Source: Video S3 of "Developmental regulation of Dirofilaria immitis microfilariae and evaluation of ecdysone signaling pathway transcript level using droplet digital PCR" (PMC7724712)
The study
The authors take microfilariae of the dog heartworm (Missouri strain) from dog blood and keep them in vitro at 26 °C for up to 22 days, under conditions meant to resemble the mosquito host. They sort the parasites by shape into four categories: microfilaria, pre-sausage, sausage and late sausage.

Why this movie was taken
It is one of four movies, one per category, recording live parasites; this one is for the sausage category. It is a single greyscale transmitted-light view with no fluorescent marker. Several larvae lie in the field, some only partly in view or out of focus. The medium, treatment and culture day for this clip are not stated, nor are the frame interval and real duration; many frames are duplicates. No clock is printed. The scale bar appears to read 10 µm. Black side bands are only padding.

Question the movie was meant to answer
What movement, if any, do larvae in this category show, and what do their bodies look like?

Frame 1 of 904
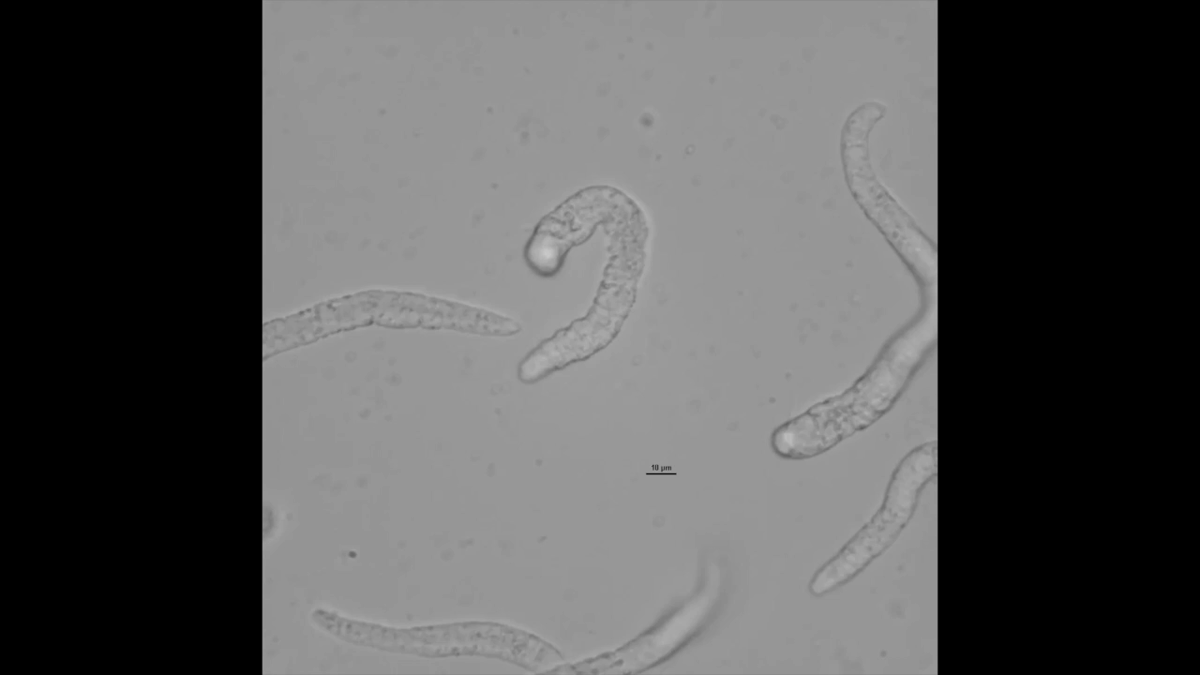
These are first-stage heartworm larvae partway through the remodelling that normally follows a mosquito's blood meal. In the mosquito, microfilariae reach the Malpighian tubules, enter their cells, and shorten and thicken into "sausage" larvae before moulting toward the infective third stage. Culture at 26 °C supplies some mosquito-like cues without the host cell.

In nematodes generally, a flexible cuticle overlies the hypodermis and longitudinal muscle, and internal pressure opposes that muscle. Contraction on one side bends the body, and alternating contraction along its length makes a wave. The movie asks how much of this movement survives the remodelling.

The fully visible central larva fits the sausage category: it is roughly 110 µm long along its curve and 12 µm wide by the scale bar, whereas blood microfilariae are typically near 300 µm and much thinner. It is bent into a hook, with a granular interior and a crinkled surface, probably cuticle folding over a shortened body. One blunt end is bright and defocused, so it probably tilts out of the focal plane. Its neighbours include more slender, tapered bodies, so development may be uneven. The hook could be active muscle contraction or a passive resting posture; one frame cannot tell.

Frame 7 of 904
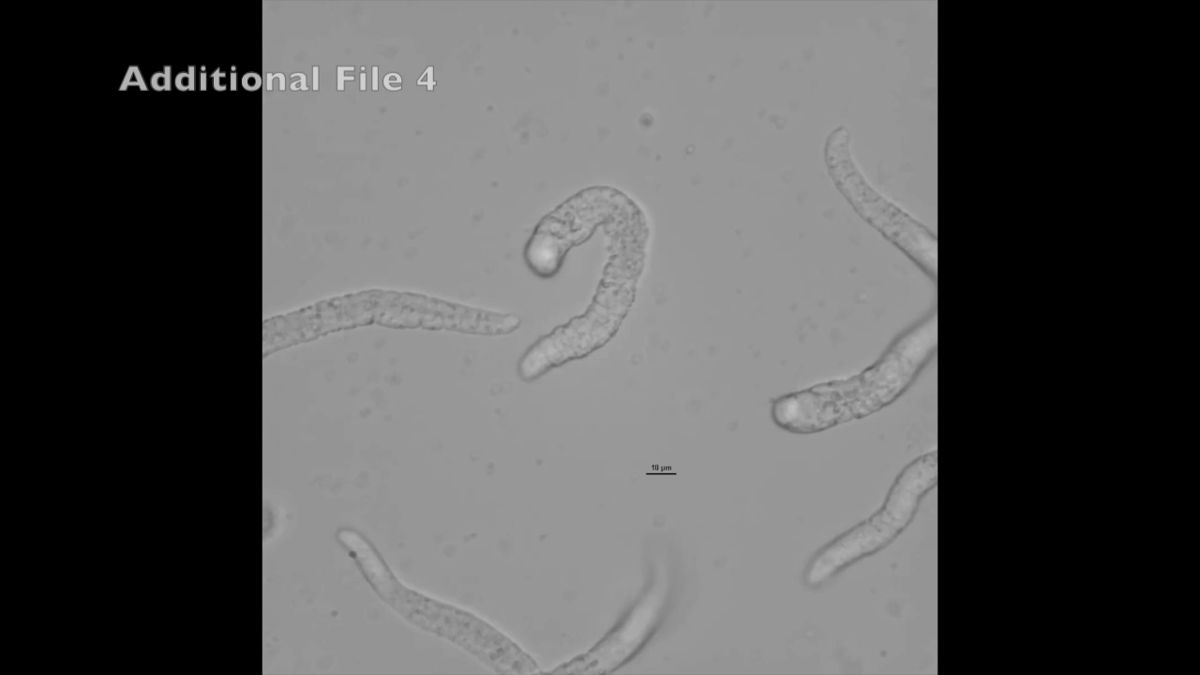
Several larvae are bending actively, so their neuromuscular system still works while the body is being remodelled. The slender larva below the central one swings its tapered end nearly 30 µm, and a hooked tip on the far side uncurls. The thick, rounded end beneath that tip swings by about 10 µm; the two limbs meet at the edge of the view and may be one bent larva. The next larva down goes from a gentle curve to a shallow S. Suspended particles stay put and the larvae move in different directions, so flow or stage drift is unlikely. Opposing bends within one body fit longitudinal muscle shortening on different sides at different points, probably under motor neuron control.

The central sausage larva keeps its hook and barely shifts at one end. That stillness could be sustained contraction, rest, or stiffness from its stouter build. Thickness alone does not abolish movement, because the thick, rounded limb also swings. The bends change posture without clear travel so far, and duplicated frames prevent any estimate of rate.

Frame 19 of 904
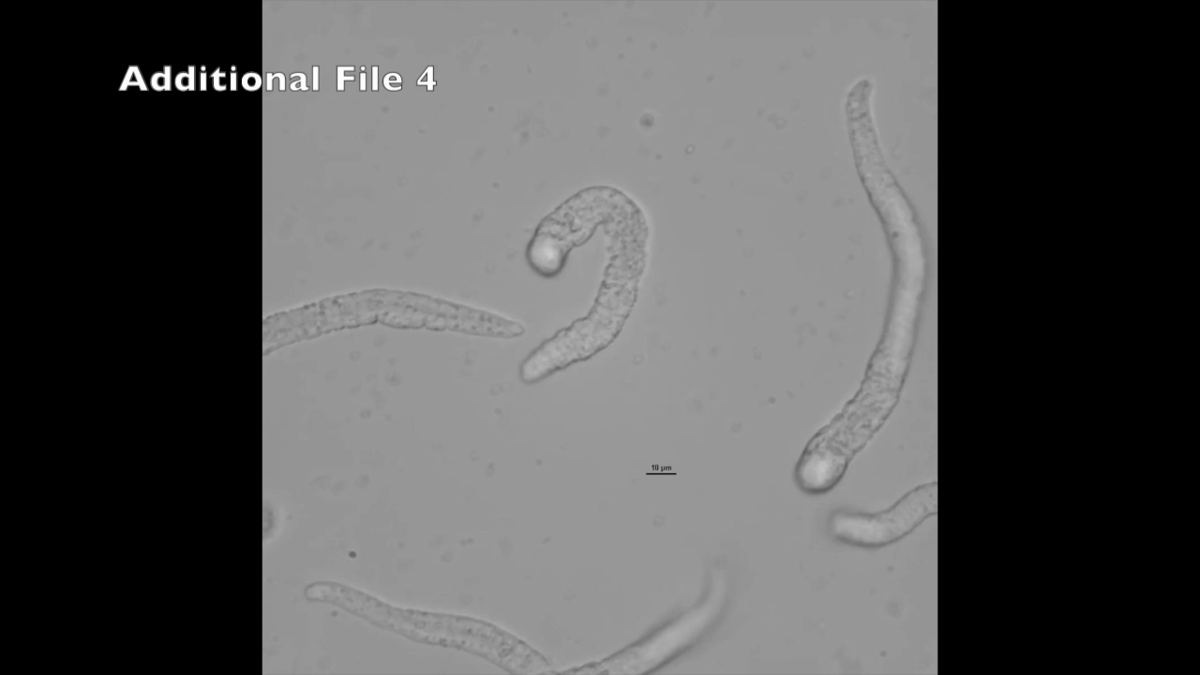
The larva on the far side is releasing a tight body bend. This brings its midbody into view and shows that the hooked tip and the thick, rounded end belong to one larva. About 135–140 µm of it is visible, tapered at one end and thick at the other, whose bright blur suggests it tilts out of the focal plane and may hide further length. As the body opens from a sharp bend into a shallow curve, the distance between its visible ends grows from roughly 90 to 130 µm. Muscle on the inner side probably relaxes while the opposite side contracts, helped by internal pressure and cuticle recoil. Straightening alone could account for most of this displacement, so it is not yet crawling.

The larva beneath it reverses its end bend, and that tip tilts out of focus, so bending is not confined to one plane. The lower slender tip briefly hooks sharply, then extends, while suspended particles nearby hardly move, again arguing against flow. The central sausage larva holds its hook, so larvae in one dish differ greatly in activity.

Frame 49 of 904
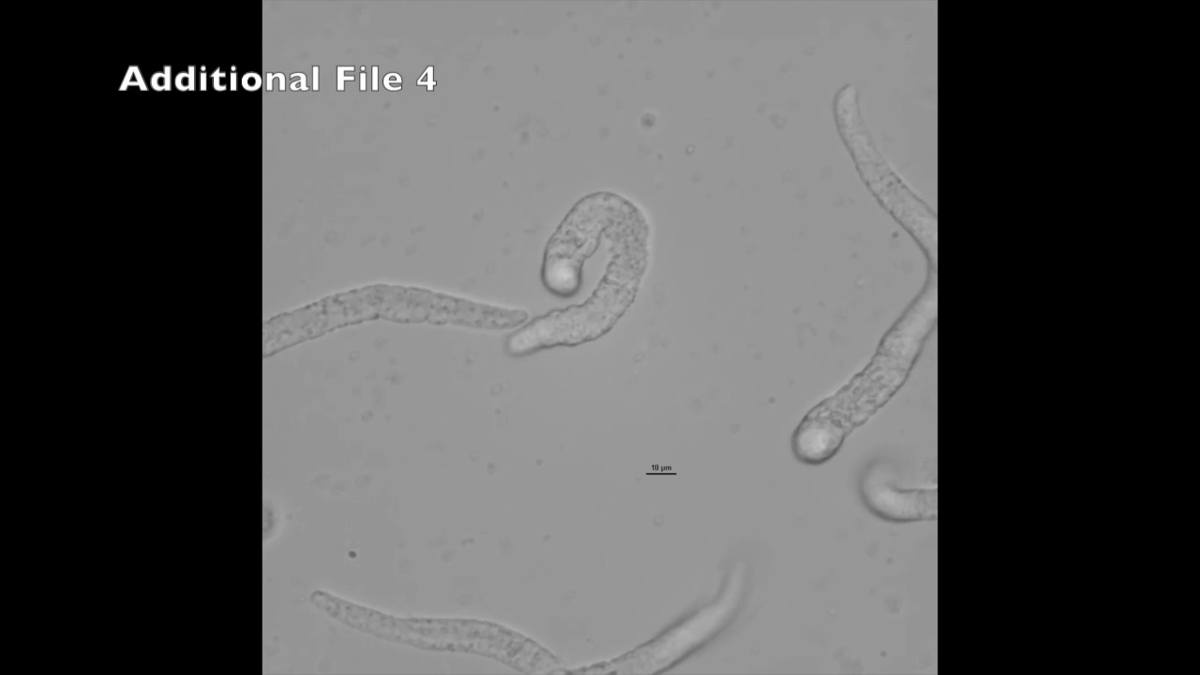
The central sausage larva now contracts: after holding its hook for most of this interval, it tightens abruptly, drawing its ends from about 40 to 28 µm apart. Both ends move roughly 10 µm, though the neighbour's tip barely shifts, so a passive push is unlikely. The earlier stillness was therefore a pause rather than paralysis or complete stiffness. Muscle on the inner side of the curve probably shortens, adding to a bend already held.

The far-side larva bends sharply again at its midbody, bringing its ends from about 130 to 85 µm apart, then partly reopens to about 120 µm. This repeat of the earlier bend suggests alternating contraction and relaxation of opposing muscle. Its thick end finishes only about 10 µm from where it started, so the cycle still gives no clear crawling. The larva beneath it curls its tip into a hook that leaves the focal plane, again independently of its neighbours.

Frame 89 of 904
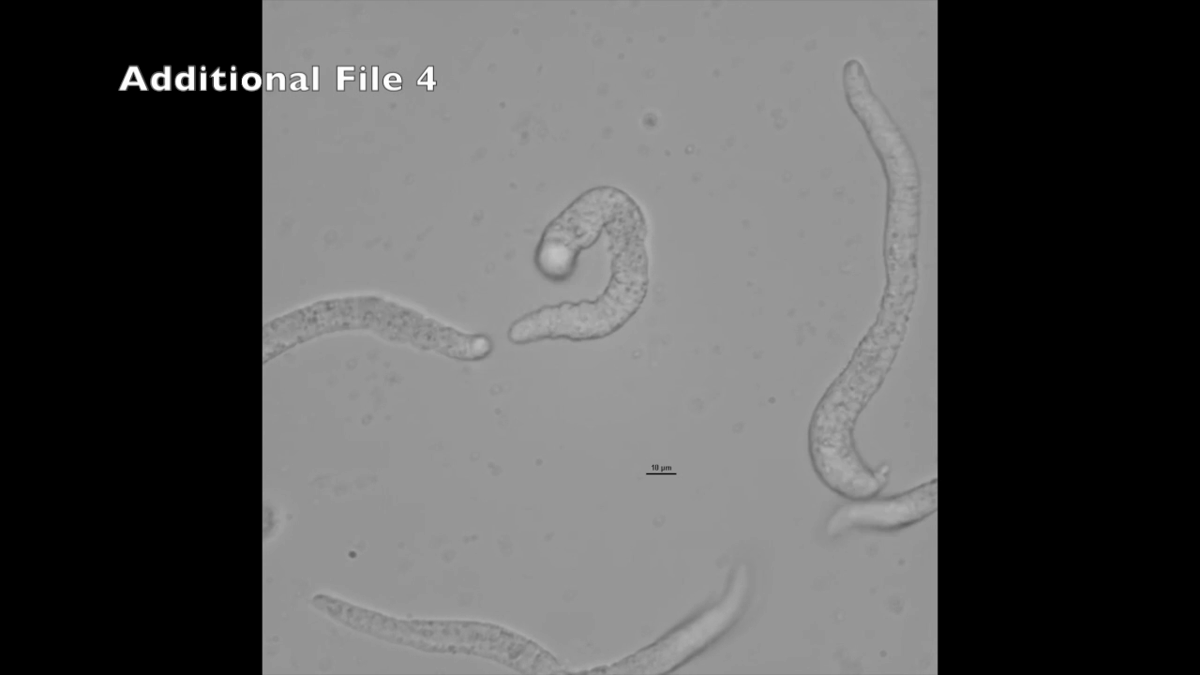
The far-side larva runs through another bend cycle and shows that bending can hide part of a body. It straightens almost fully, folds again at the midbody, then swings its thick end into the focal plane as the body takes an S shape. The rounded, bright end seen until now was a bend viewed nearly end-on: the body continues past it to a small narrow projection, probably the tail spike known from filarial sausage larvae. Its visible length is now about 165 µm. The central larva's bright end may hide length in the same way.

The central larva is now clearly cycling, its ends parting to about 36 µm, closing to about 19 µm and reopening to about 27 µm, yet it never leaves the hook. Probably its muscle modulates a held curve. As the hook closes, its lower limb sweeps up onto the slender neighbour's tip. The neighbour then arches and pulls that tip about 17 µm away; touch could have triggered this, but one withdrawal cannot show it.

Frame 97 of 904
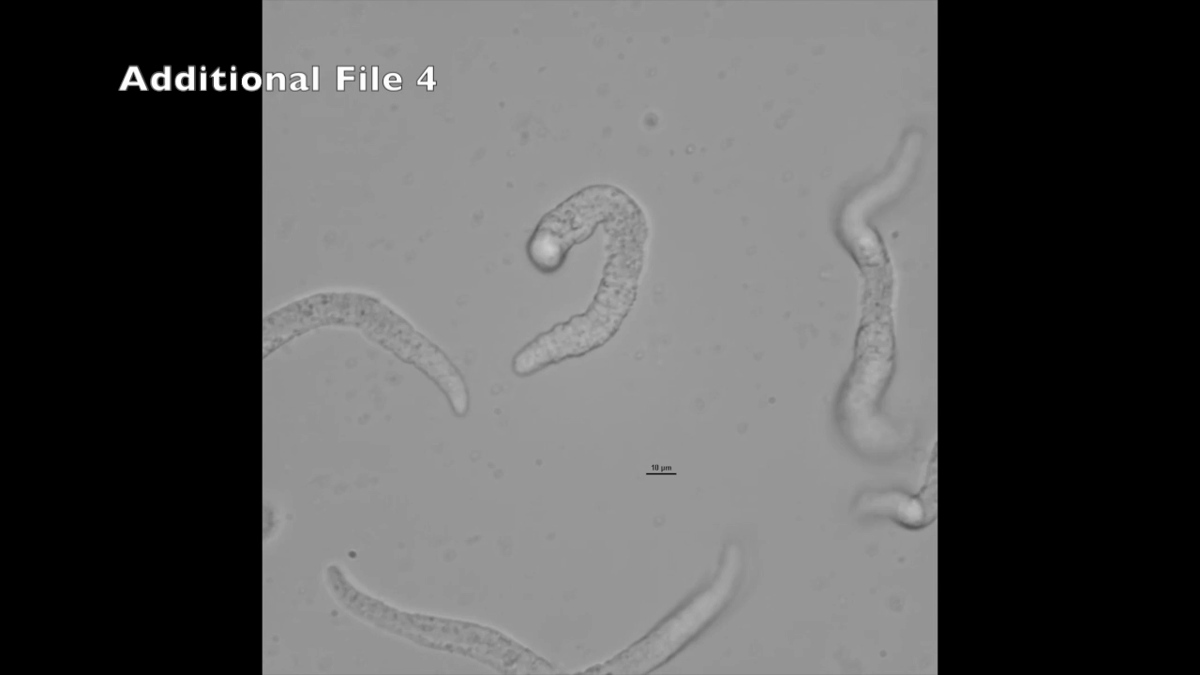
The far-side larva folds in three dimensions, so its bending muscles can throw the body into depth as well as sideways. It first swings its tapered end over while staying extended, then abruptly kinks near that end as both ends leave focus; their separation falls from about 133 to 103 µm. Because the bends hide length, this probably isn't true body shortening: nematodes lack circular body-wall muscle, and longitudinal muscle mainly bends them. The larva beneath folds in the same interval. The two lay against each other beforehand, so a push or touch response is possible alongside independent contraction.

The central sausage larva quickly relaxes its hook, its ends parting from about 28 to 39 µm, and then holds still. It has only returned to the opening it had at the start of the clip, so this hook is probably its resting curve. The slender neighbour meanwhile swings its tip a further 23 µm away. This stroke starts across a visible gap of roughly 8 µm, making direct touch a weaker explanation for it and spontaneous bending more likely.

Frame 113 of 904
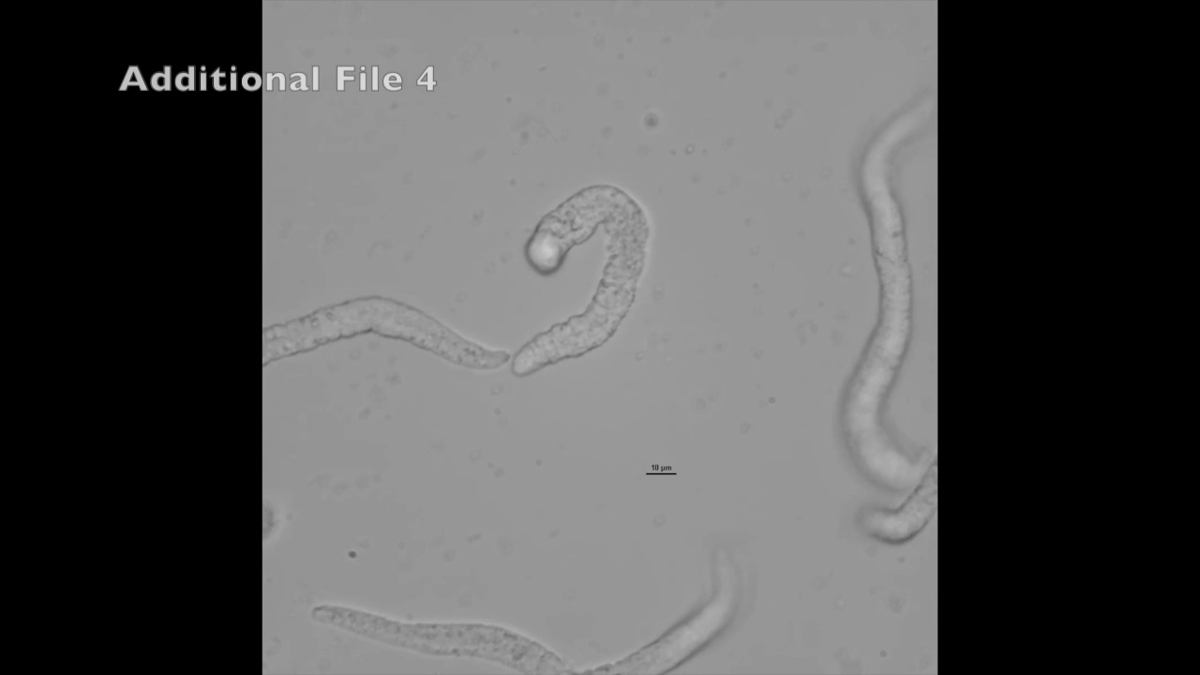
The far-side larva releases its three-dimensional fold. It first holds and slightly deepens the kink, then abruptly opens into a long, shallow S, its visible ends moving from about 103 to at least 123 µm apart. This rapid recovery supports the earlier reading that bending hid length rather than the body shortening. Muscle on the inner side of the kink probably relaxed, with opposing muscle, internal pressure and cuticle recoil helping to straighten it. The larva beneath changes its hook in the same step and ends up against the far-side larva's thick end, so their movements may be mechanically linked.

The slender neighbour reverses its withdrawal, swinging its tip about 24 µm back until it nearly or actually touches the central sausage larva. The inner side of its bend creases, as expected where cuticle is compressed. The central larva holds its hook at about 38 µm, so close approach, or any light contact, does not reliably trigger movement. The lower slender larva straightens its tip, again with no sign of crawling.

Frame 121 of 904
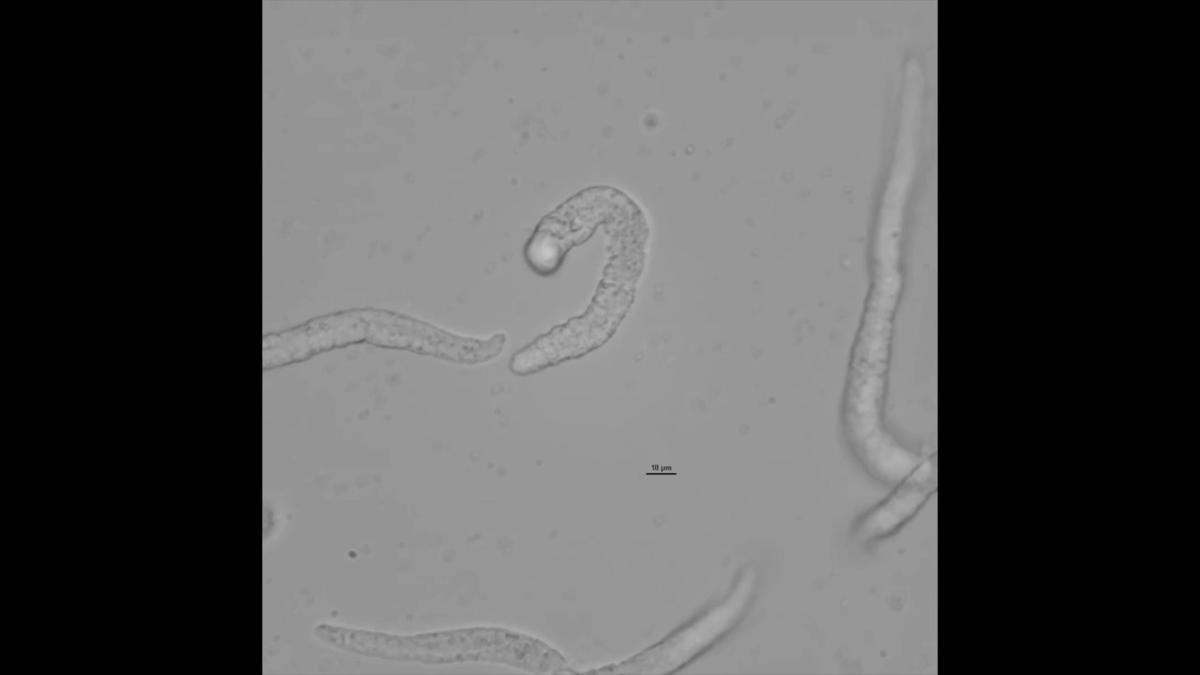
The slender neighbour bends its tip and its trunk separately, so its muscle is controlled locally even over short distances. Its broad arch flattens slightly while the last few micrometres flex sharply the opposite way, carrying the tip roughly 7 µm and opening a clear gap from the central larva. Muscle on the outer side of the arch probably shortens near the tip while the inner side of the trunk relaxes. Withdrawal after touch is possible, but this larva has made similar strokes without contact.

The far-side larva takes out the bend near its tapered end, which swings about 15 µm and restores an almost straight front-to-midbody line, although its thick end stays bent. The larva beneath unhooks at the same time, in keeping with a mechanical link but not proving one. Both lower limbs also shift by 7–10 µm. The central sausage larva holds its hook at about 37 µm, pausing again while its neighbours move.

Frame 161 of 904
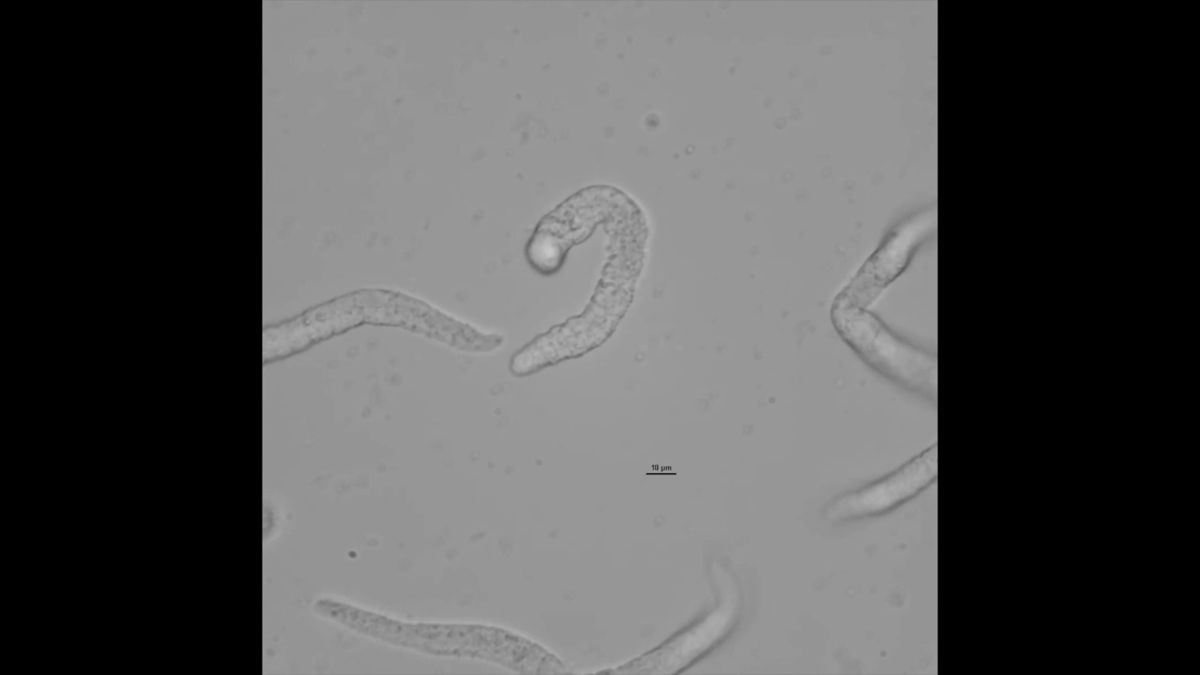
The far-side larva bends at two separate sites in turn, so its muscle can form a fold at more than one point along the body. It first kinks near the tapered end, holds that pose, then straightens. A slight midbody kink follows and sharpens quickly into a fold of roughly 80–90°, probably as muscle on its inner side shortens locally. Neither fold travels visibly along the body, so this looks like flexing in place rather than a propulsive wave.

During the first kink, the body turns through depth and shows a bright knob, with the blurred front continuing beyond it. The central larva's bright end could be a similar bend, though no continuation shows there. The larva beneath hooks and extends even after a gap opens between the two, which weakens the mechanical-link idea, although contact beyond the view is possible.

The slender neighbour comes within a few micrometres of the central larva, possibly touching it, then deepens its arch. The central larva still holds its hook, at about 37 µm.

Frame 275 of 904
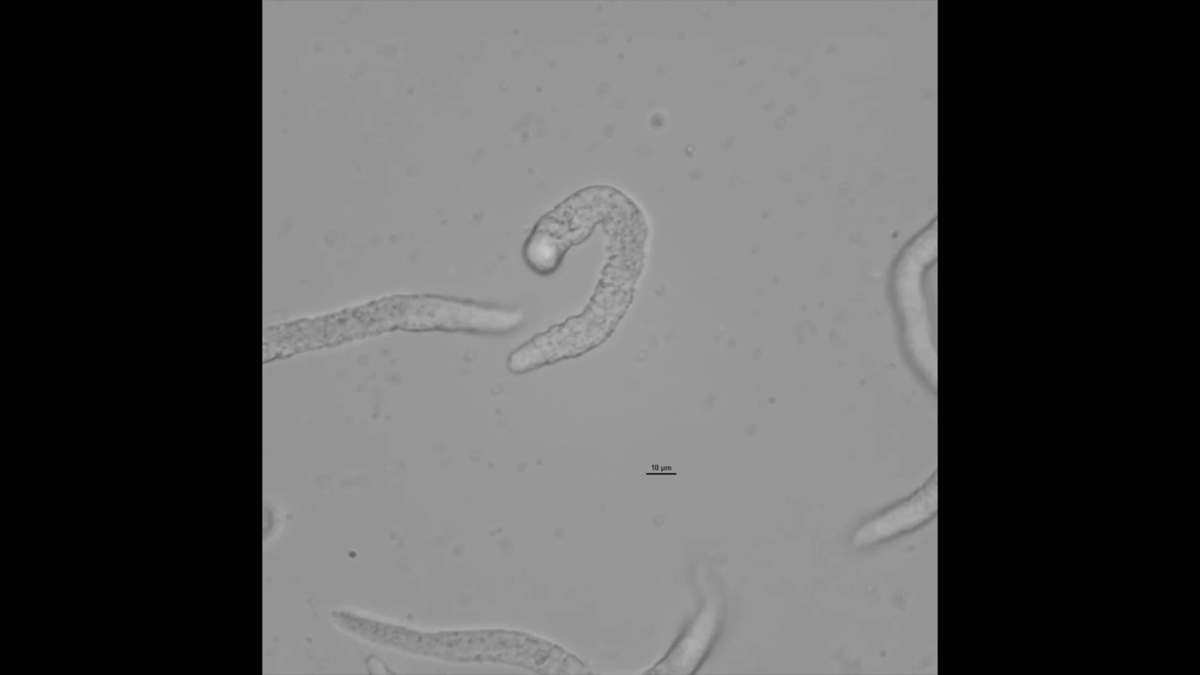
The far-side larva runs through repeated fold-and-release cycles. Its sharp midbody fold opens into a broad curve and then a shallow S with the opposite bend, and the body straightens almost fully, bringing one end into view. That end hooks, the midbody folds again, and the larva straightens a second time before folding a third time out of focus and finishing as a broad curve. These reversals fit muscle on opposite sides of the body shortening in turn. The second fold forms about 12 µm from the first, either at another body site or after a small shift. By the end most of the larva lies beyond the view, so I cannot exclude some displacement.

The slender neighbour flattens its arch, and both its crest and tip end several micrometres nearer the central sausage larva, a possible small advance or just a change of bend. Its tip comes close enough for possible contact, then lifts out of focus. The central larva holds its hook at about 38 µm throughout, so nearness to an active neighbour again does not trigger it. The lower slender larva swings its tip about 17 µm and largely returns.

